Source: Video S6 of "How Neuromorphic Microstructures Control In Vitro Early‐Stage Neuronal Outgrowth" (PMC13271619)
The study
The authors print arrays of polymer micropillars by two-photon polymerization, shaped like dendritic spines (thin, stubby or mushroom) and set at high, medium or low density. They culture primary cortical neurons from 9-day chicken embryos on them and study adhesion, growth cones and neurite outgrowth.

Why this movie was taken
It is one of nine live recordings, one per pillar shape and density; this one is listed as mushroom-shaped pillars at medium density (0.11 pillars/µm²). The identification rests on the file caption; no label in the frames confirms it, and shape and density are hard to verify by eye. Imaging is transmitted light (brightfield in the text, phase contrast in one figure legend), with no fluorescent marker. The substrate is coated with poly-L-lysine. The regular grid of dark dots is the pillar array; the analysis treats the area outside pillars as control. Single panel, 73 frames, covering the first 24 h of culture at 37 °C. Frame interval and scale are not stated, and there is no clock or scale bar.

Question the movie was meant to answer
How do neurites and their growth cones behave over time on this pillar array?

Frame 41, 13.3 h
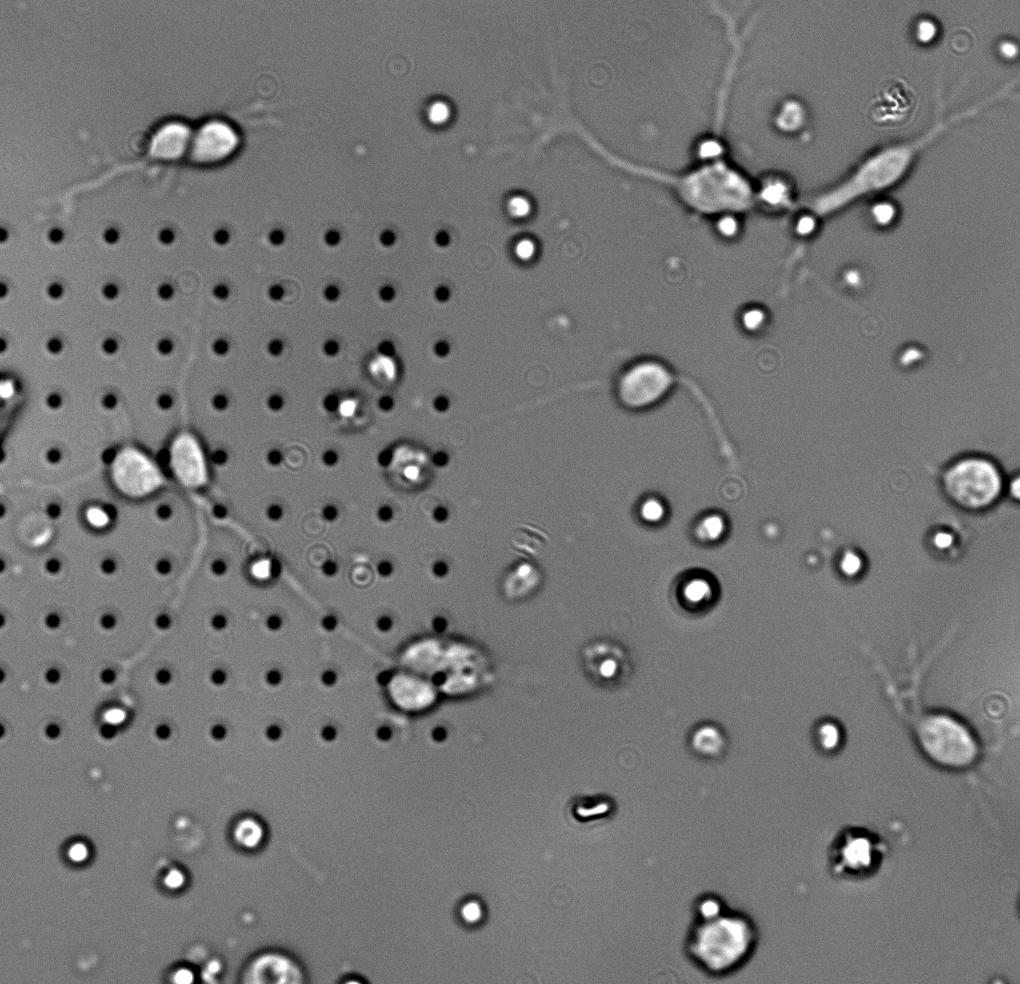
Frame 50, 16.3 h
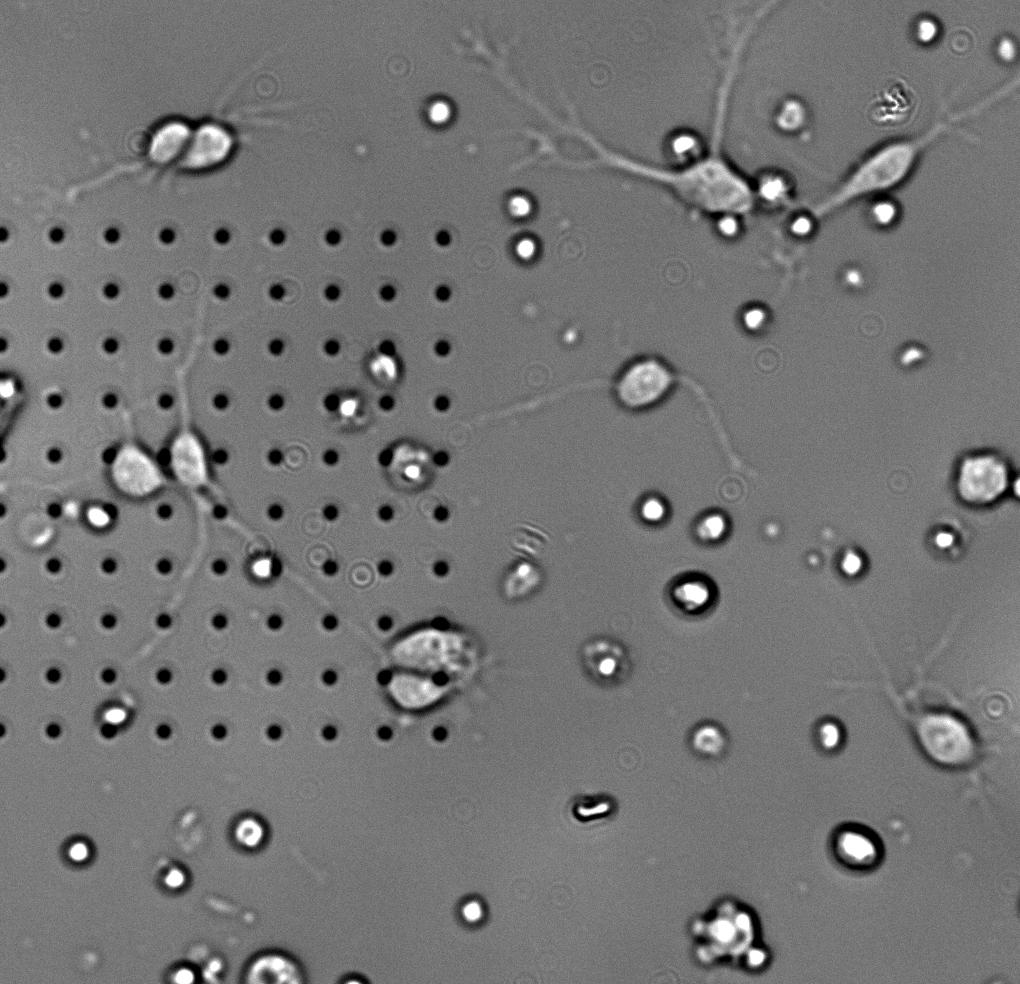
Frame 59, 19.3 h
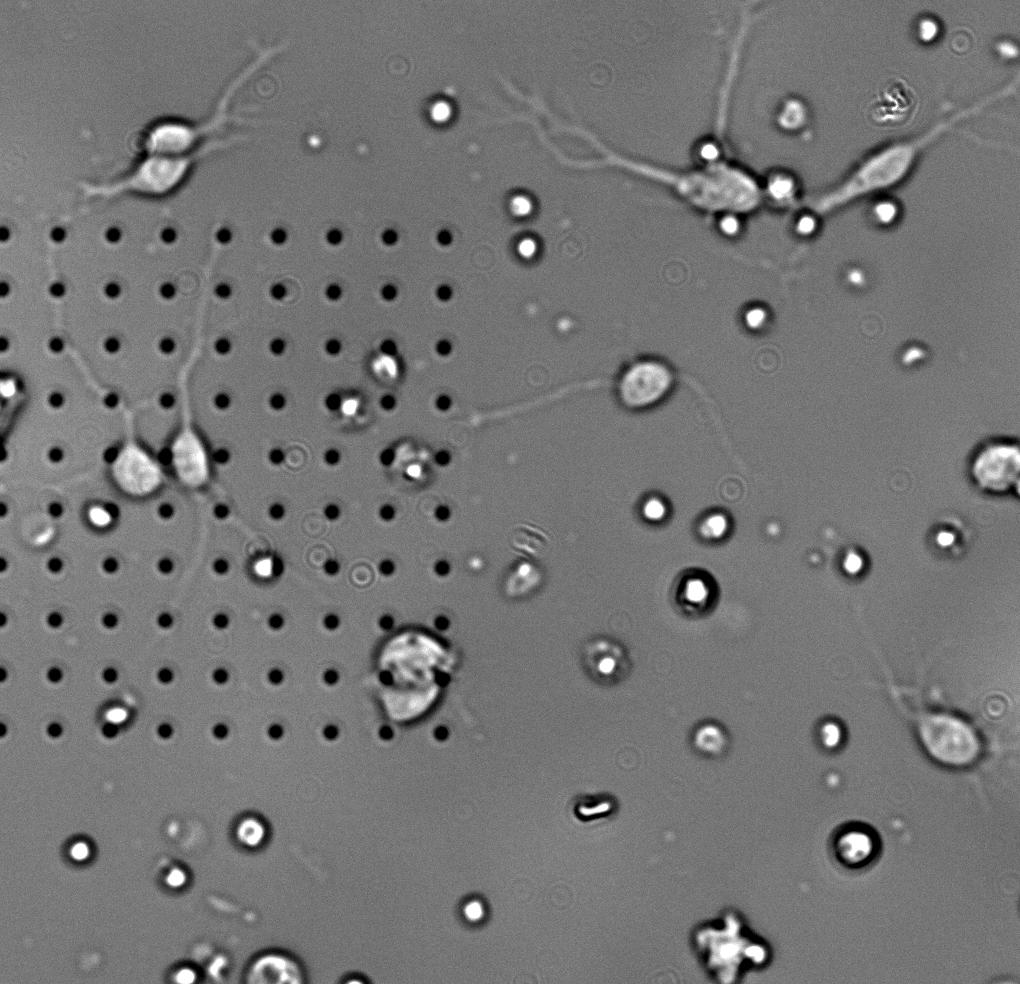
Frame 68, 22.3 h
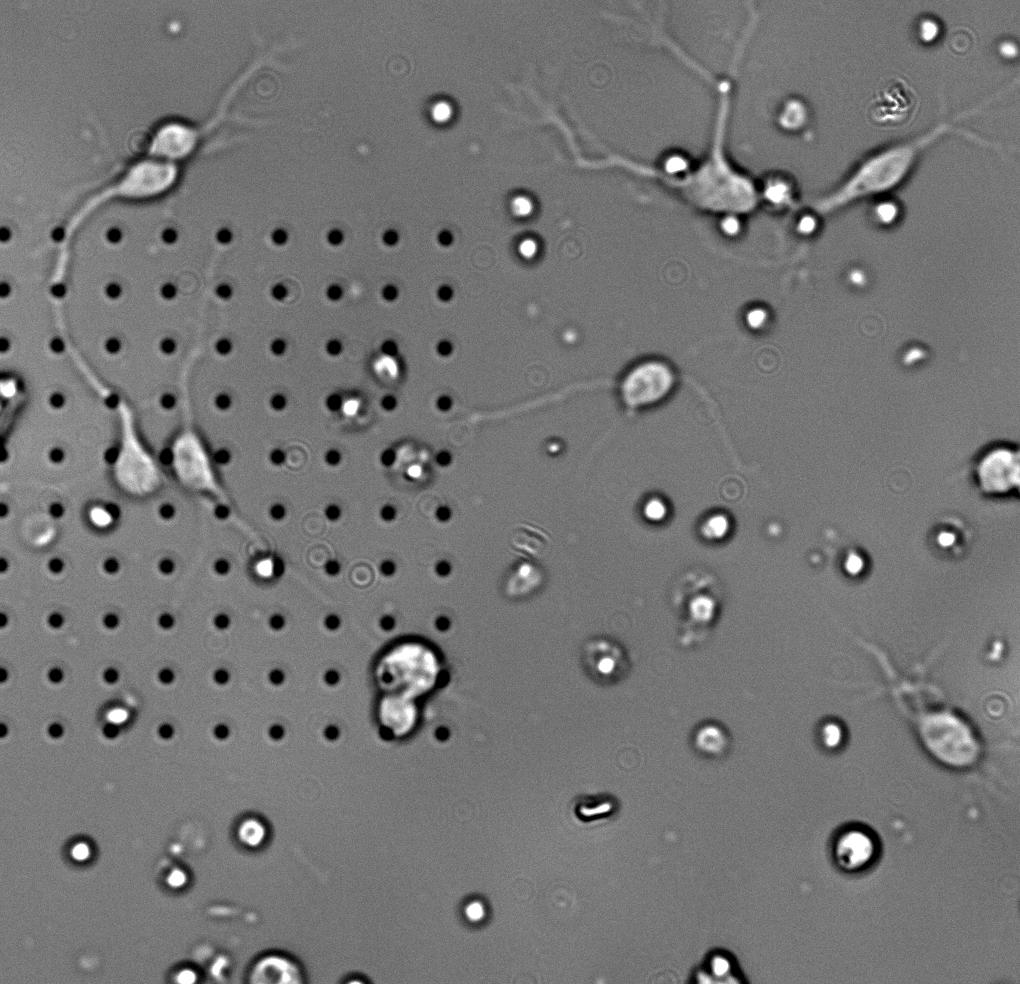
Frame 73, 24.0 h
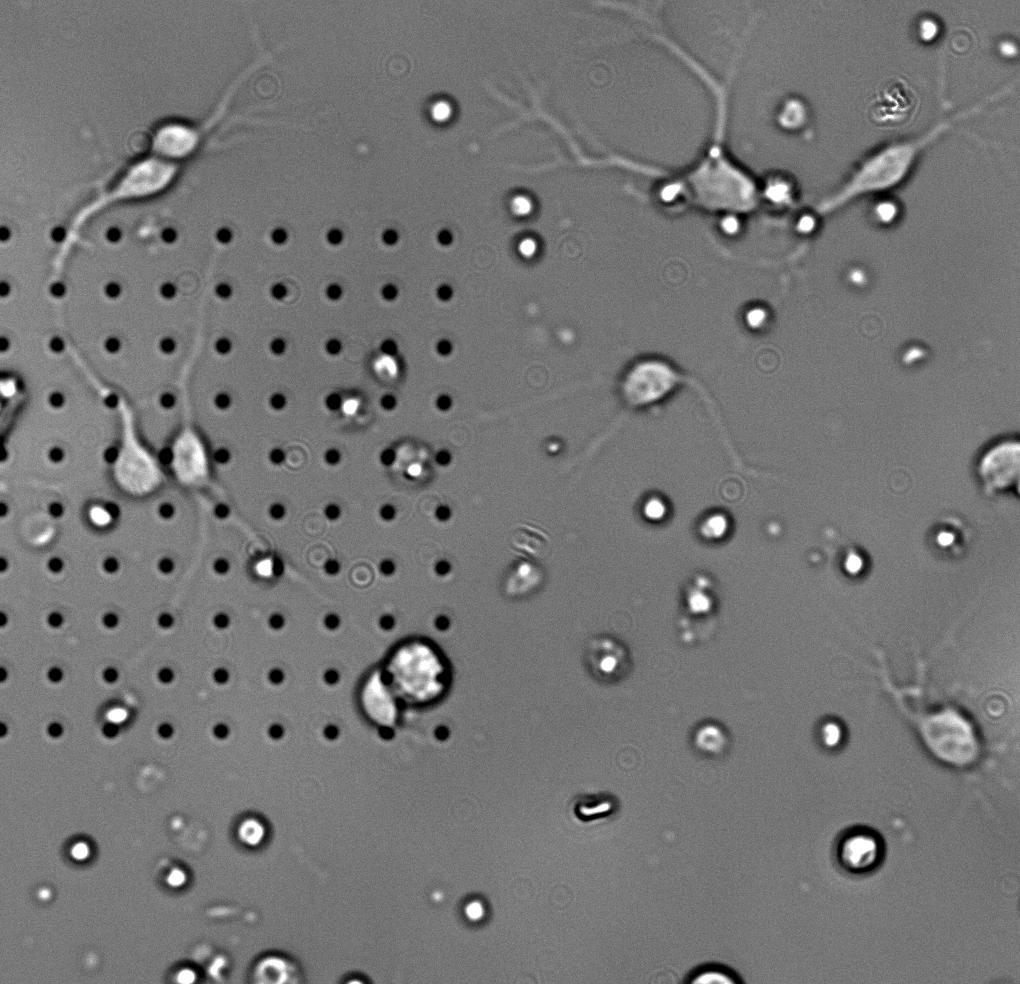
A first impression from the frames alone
A pillar-bent neurite route survives filling and emptying. Seen: a new neurite turned at successive pillars at 18.0-19.0 h. It faded at 21.0-21.3 h, became a thick curved shaft by 22.0-22.3 h, then thinned in the middle from 23.3 h while the left neuron's part kept its bends. Established: a tensed strand free between its ends straightens. Inference: intermediate attachments hold it, and material moves along a retained core. Adhesion to the flat floor between pillars could also hold the curve.

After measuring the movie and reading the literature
Nerve process follows posts and holds its path
One young chick neuron grew a process from post to post and its lower part kept the same path while it faded and brightened, but bends away from the posts lasted too in two neighbouring processes, so the posts are not shown to be what holds the curve.

First, what is missing: no cutting and no adhesion imaging exist for this neurite, so what holds its bends is untested, and the shifted-lattice test that could be run was not significant (P 0.07-0.18). Everything below concerns one neurite in one movie.

The left neuron on the array sends out a process that moves between adjacent pillars: diagonally at 17.7 h (frame 54), then up a column by 19 h, with a sideways probe. It then fades and brightens more than once. Contrast between the second and third pillars runs 21, 11, 25, 13, 43 grey levels at frames 57, 60, 62, 65 and 70; empty floor mostly gives 1-3, at most 6. Pillar focus is flat and drift at most 1 px. The lower two segments stay within 2 px, about 0.4 µm at the stated pitch, in 17 of 17 frames. That part is real.

The rest needs correction. The upper third did not keep its route: it lay left of the top pillar until frame 64, was lost in noise at 65, and the bright shaft from frame 67 runs on that pillar's other side. That shaft came down from the upper cell while the left soma's base filled from below, so it is probably a second cell's process. One lower segment is near noise at frame 65, so a surviving core is not proven there. 'Thick' is mostly brighter in the lower segments.

Do pillars hold the bends? One bend sits 6-12 px from a pillar centre in 16 of 17 frames; the bend nearest the soma is not at a pillar. Four pillars lie within 9 px of the early route against 1.5 expected, but a shifted lattice does this 9% of the time. Next door, the right neuron's neurite keeps one off-pillar bend in 17 of 17 frames and another in 10 of 17, 24-32 px from any pillar. One neurite on bare floor stays curved in 11 of 11 frames viewed over 16 h. Pillars are thus not necessary for a bend to last in those two neurites; whether they help in this one is open.

Hopping to nearby pillars is known (PMC3681759), and the source paper already proposes pillars as anchoring points. Actin waves (PMC5741660) could explain the cycles but cannot be resolved at 20-min frames. Five other movies gave no clear repeat in a coarse survey. Supplementary Fig S7 images and Fig 4 were not viewed. Verdict: a neat, single, largely ordinary example.

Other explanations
1. Pillars pin the bends: about 40% as a contributor, about 10% as the only anchor. For: P2 vertex 6-12 px from centre in 16 of 17 frames; 4 pillars within 9 px of the early route against 1.5 expected. Against: shifted-lattice P = 0.07-0.18; off-pillar bends in the neighbour; soma-side bend not at a pillar. 
2. Fading and filling is focus or display: about 5%. Pillar focus is flat and the right neurite does not brighten in step at frames 62 or 66-70. 
3. Retraction and re-growth along an adhesive trail rather than a surviving core: about 25%. P1-P2 is near noise at frame 65 and P0-P1 is lost, but P2-P3 is visible in 20 of 20 frames from 54. 
4. The bright upper shaft is a different process from the upper cell: about 65% for P0-P1, given its move to the other side of P0 and its arrival from above. 
5. Actin waves cause the cycles: possible, untestable at 20-min frames; a wave at the reported 2.2 µm/min would cross this roughly 43 µm route in about one frame.

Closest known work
Nearest, opened in passages: PMC3681759, which states from earlier work that neurites align to pillar geometry by following existing contacts and extending to a nearby new pillar. Same: post-to-post route. Differs: mammalian neurons, silicon pillars; no fill/fade on a fixed track in the passages read. Left as new: only the single-neurite record that lower segments stay within about 0.4 µm through three brightenings. 
PMC13271619 (opened, source): same pillars, anchoring idea, no route-retention analysis. 
PMC5741660 (opened in passages): actin waves travel from neurite base to tip with transient growth-cone retraction; no pillars. 
PMC12457675 and PMC7815929 (abstract openings only, not opened): nanotopography guiding actin waves; adhesion patches arresting axon retraction after cutting.

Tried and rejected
Automatic least-cost tracing wandered off in most frames and was discarded; corridor ridge measurement replaced it. Bend fits using the short piece next to the soma are unreliable (vertex 27-56 px from P3) and were checked against hand-read points. Shifted-lattice P values use hand-read polylines. The right neurite's detector also returned unstable bends nearer a pillar (rows 278-300, 13-22 px away), not used as controls. High-gain S5 crops were saturated and count neither way. The source paper was opened in the same call block as early measurements, before the controls were finished.

